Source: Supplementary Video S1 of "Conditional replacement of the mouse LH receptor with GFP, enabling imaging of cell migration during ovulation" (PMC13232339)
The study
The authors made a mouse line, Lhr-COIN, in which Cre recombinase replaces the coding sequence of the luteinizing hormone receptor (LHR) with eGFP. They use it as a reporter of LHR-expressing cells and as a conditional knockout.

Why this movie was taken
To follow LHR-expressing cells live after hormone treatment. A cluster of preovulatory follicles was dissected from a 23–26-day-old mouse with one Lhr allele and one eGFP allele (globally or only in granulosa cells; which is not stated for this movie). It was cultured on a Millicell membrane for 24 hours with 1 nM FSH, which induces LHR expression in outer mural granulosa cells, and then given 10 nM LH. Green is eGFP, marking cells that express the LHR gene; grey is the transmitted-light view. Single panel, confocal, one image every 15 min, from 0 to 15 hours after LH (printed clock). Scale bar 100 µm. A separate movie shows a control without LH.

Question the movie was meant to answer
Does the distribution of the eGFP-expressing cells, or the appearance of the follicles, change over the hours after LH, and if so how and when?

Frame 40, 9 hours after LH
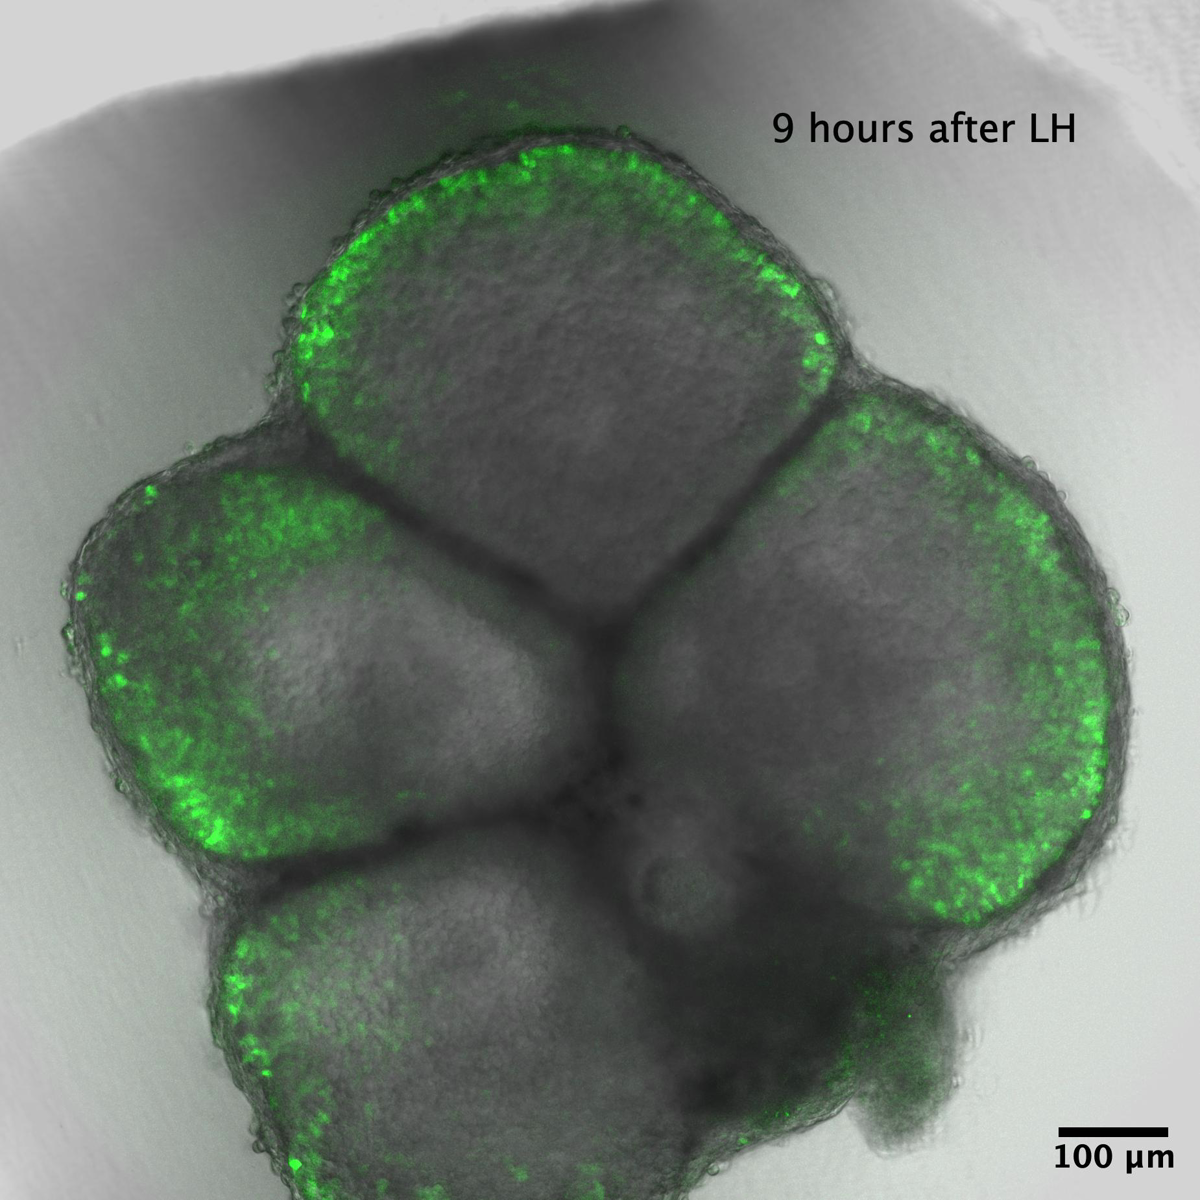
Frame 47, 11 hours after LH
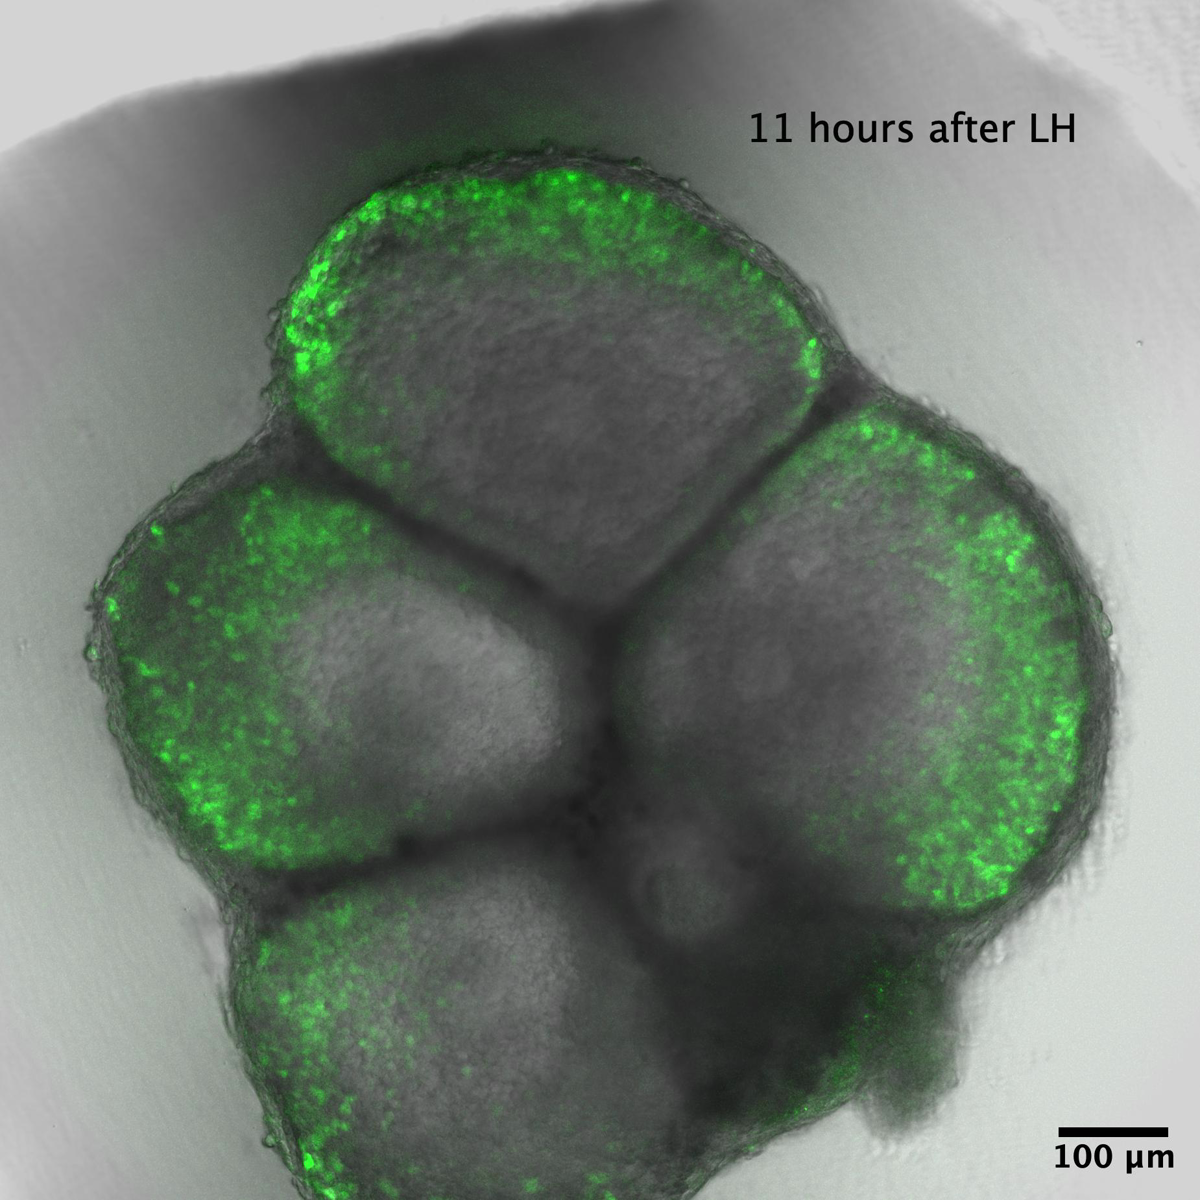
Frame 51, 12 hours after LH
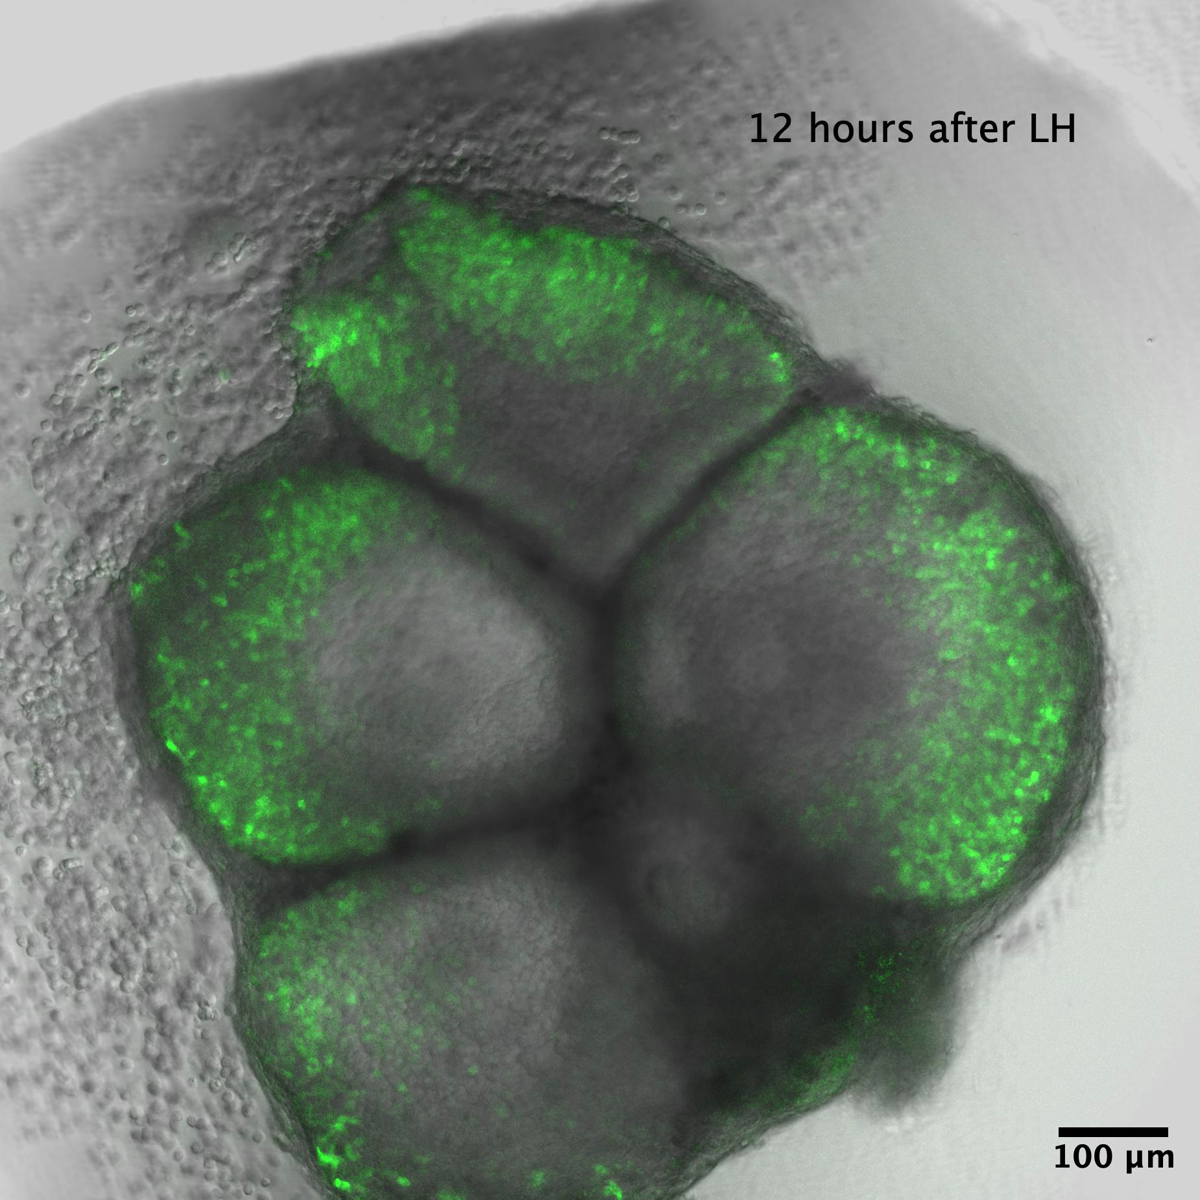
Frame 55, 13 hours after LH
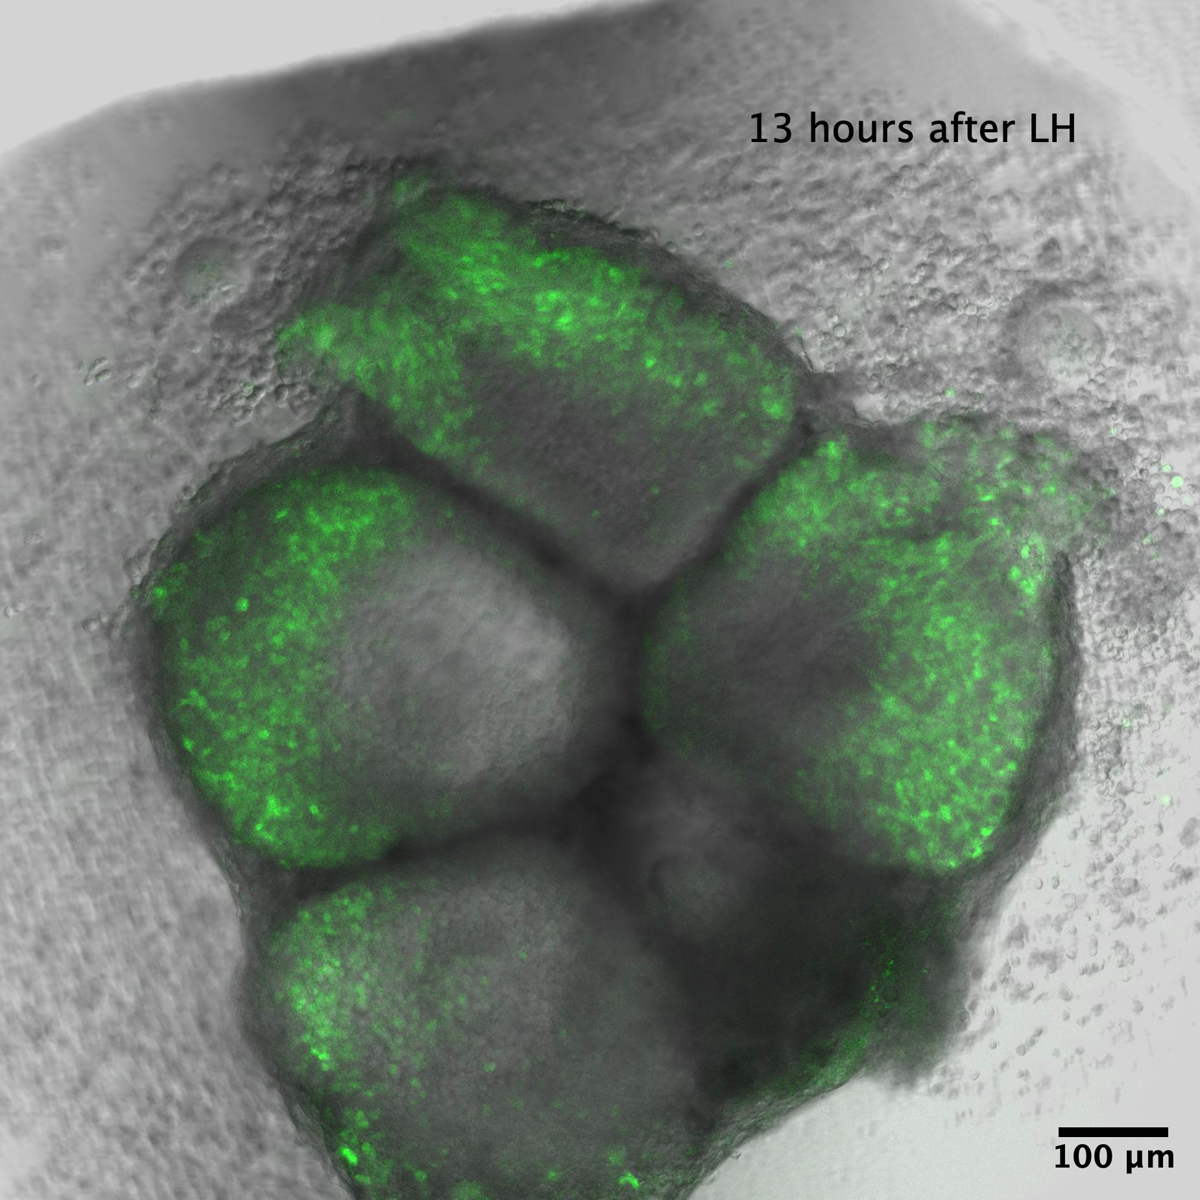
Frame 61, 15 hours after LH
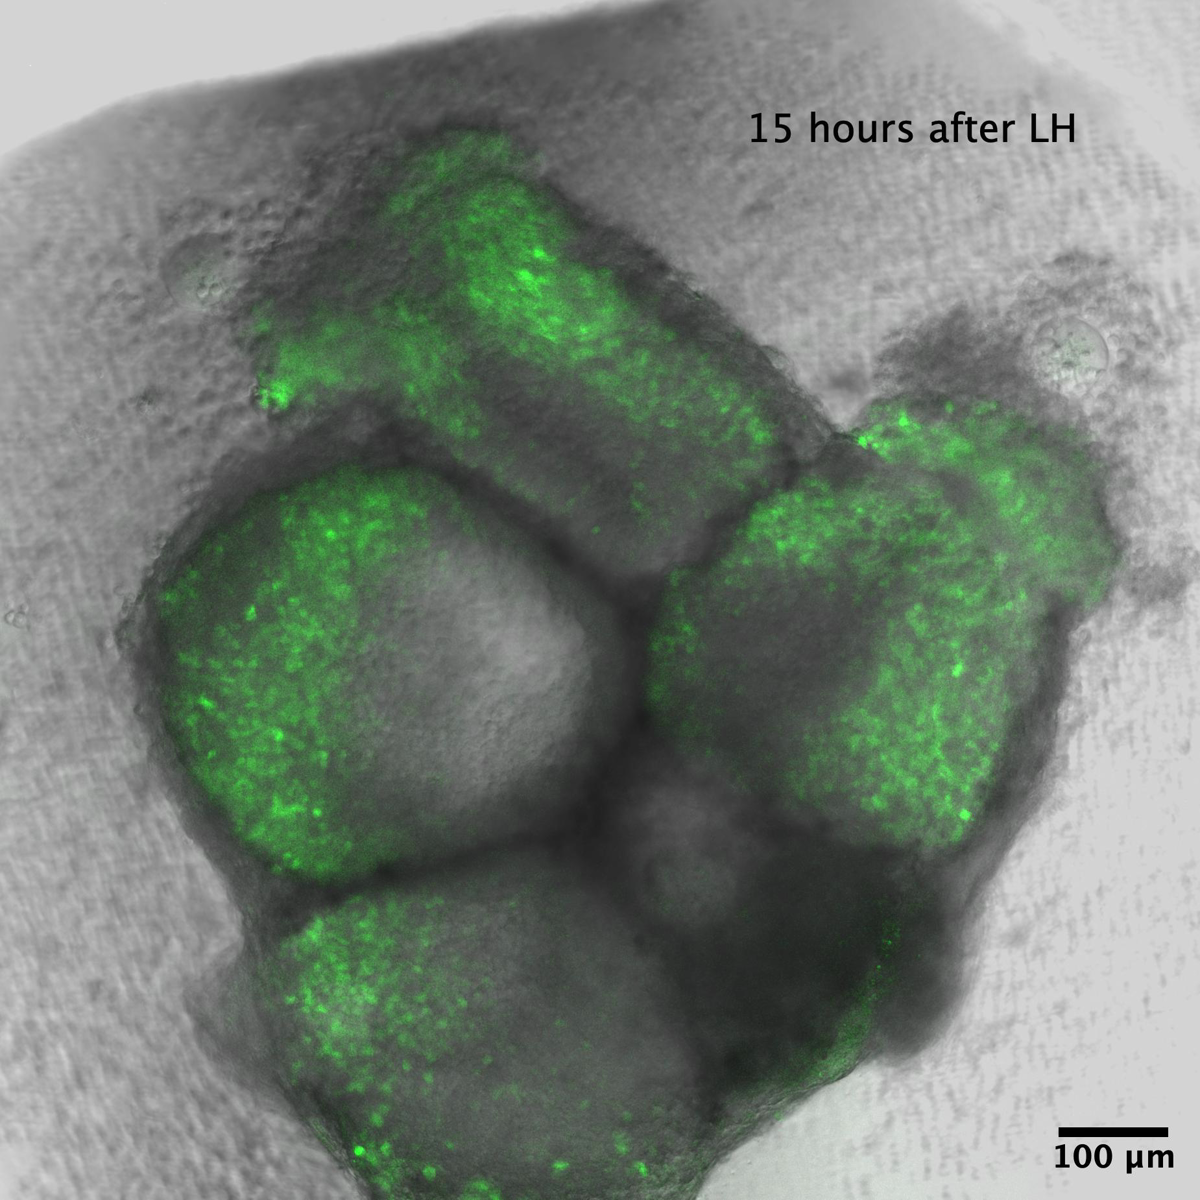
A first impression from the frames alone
The arrangement of LHR-expressing cells differs locally at the future rupture sites before the wall opens. Frames: in the uppermost follicle the eGFP layer deepens over the top of the arc, but at the left shoulder it stays a thin bright line with unlabelled tissue directly beneath. That shoulder opens at about 12 h. In the right follicle an unlabelled notch appears in the outer part of the layer at the upper shoulder by about 10–11 h, close to where the wall bulges at about 13¼ h. Inference: a local failure of ingression, or local loss of mural cells, may mark or create the weak point. Alternatively, early wall thinning may stretch the layer. With two ruptures this could be coincidence.

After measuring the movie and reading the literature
Follicle wall stretches locally before one rupture
In one of two mouse follicles that released their contents, the layer of hormone-receptor cells stayed thin and was pulled sideways where the wall later opened, but the other opened where the layer had become thick, and thinner or patchier places elsewhere did not open.

Ovulation opens the follicle wall at one place. Does the layer of LHR-expressing granulosa cells differ there beforehand? This movie has two ruptures, so it cannot test prediction, and cause is untested.

In the uppermost follicle (1 of 2) the description is right. The labelled layer deepens over the top of the arc to 46-56 µm by about 10.75 h, while the left shoulder stays at 31-39 µm. It falls to 13-14 µm at about 11.75 h, and the wall is open in the next frames. Tracking patches of label along the rim shows that this sector lengthens 1.25 times by frame 45 and about 1.6 times by frame 47 (1.53-1.76 with three patch sizes), while most of the arc shortens. This looks like a wall bulging at one spot. Before frames 44-45 the breach does not stand out: at frame 42 an intact shoulder is stretched slightly more. Over the first nine hours the breach sector is the most stretched of 12, but narrowly.

The right follicle (the other rupture) differs. A notch lies near 60°, a second near 22°, and the breach spans about 35-65°. The layer there is in the thinner quarter until about 12.25 h, then reaches 127 µm, among the thickest, just before opening; most of that rim shortens.

Places that do not open can look as weak. The right shoulder of the uppermost follicle is thinner (23-25 µm) and holds. The left follicle keeps a larger unlabelled sector to 15 h without rupturing. Label is uneven in the control too, and the authors suggest FSH reaches clusters unevenly.

One result goes against this reading. From frame 20 to frames 40-44, both breach sectors gained depth less than nearly all other sectors (lowest 2-7%). With baselines at frame 1 or frame 36 they rank at 17-55%, and small angular shifts change the result. Slower ingression at the future opening is therefore weakly suggested, not shown, and is hard to separate from stretching.

The source paper prints these frames in Figure 4A but pools the arc and stops at 8 h; Figures 2 and 3 do not address it. Published live imaging already describes distension and local thinning in the final hour, with a theca thin at the site from the start (PMC11567896). What remains is the behaviour of the LHR-expressing layer in one follicle. The same lab's 2024 ingression paper may cover it; I could not open it.

The observation is half right. A local marker of the rupture site is not supported. The next test is a blind angular map in many follicles with a theca or matrix label.

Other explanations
(a) Slower ingression at the future breach marks or creates the weak point: about 0.15. For: gain in depth from frame 20 to frames 40-44 in the lowest 2-7% of windows in 2 of 2 ruptured follicles; right breach sector in the thinner quarter until frame 50. Against: ranks fall to 17-55% with baselines at frame 1 or 36 and change with small shifts; the right sector catches up to 127 µm before rupture; a thinner intact shoulder holds. Not independent of stretch.
(b) Local loss or death of mural cells: about 0.03. For: more death on the ruptured side in culture (PMC11500180). Against: eGFP at the top shoulder rises from 2455 at frame 36 to 3403 at frame 44; it falls from frame 46 as neighbours rise, which fits displacement.
(c) Slow tension from early on, site fixed by a thin theca (PMC11567896): compatible with the best reading as upstream cause; not measured here.
(d) Focal plane, flattening or tissue rolling into view: about 0.17, one plane only; most relevant to the right follicle at frames 52-54. Saturation is minor at frames 37-49.

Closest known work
Nearest opened: PMC11567896. Same: final-hour distension at the thinnest wall, rapid local thinning, cumulus first; theca at the future site already thinner just after hCG. Differs: no LHR reporter, no rim tracking of that layer by angle. What is left as new is only the behaviour of the LHR-expressing layer, in 1 of 2 ruptures.
PMC12744267 (opened): asymmetric wall thickness from the start, global thinning and higher wall stress before rupture; no labelled cells.
PMC11500180 (opened): ruptured and unruptured sides differ in transcripts and cell death; no live layer map.
PMC11434234 (opened): stiffened mural layer is retained after ovulation; no pre-rupture map.
PMC10873281 (Owen and Jaffe 2024, cited; could not be opened): I recall its abstract reporting apical mural granulosa thinning from about 4 h after the LH peak. Untested lead; if right, the core is already in print.

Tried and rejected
Wall-to-eGFP gap: unreliable at the top left shoulder (zero or negative), not used. First polar depth tables stopped on an error. Dense optical flow returned nothing; replaced by patch tracking. Corrected from my first draft: the claim that the top breach sector was not special before frame 36 was wrong for the frame-1 start (1.51, highest of 12 by a small margin), and the claim of breach where the layer is thickest holds only for frames 52-53. Left-follicle tracking is weak (minimum match 0.71). Breach and notch angles read by eye. Fixed-centre depth mixes geometry with thickness when the follicle changes shape.

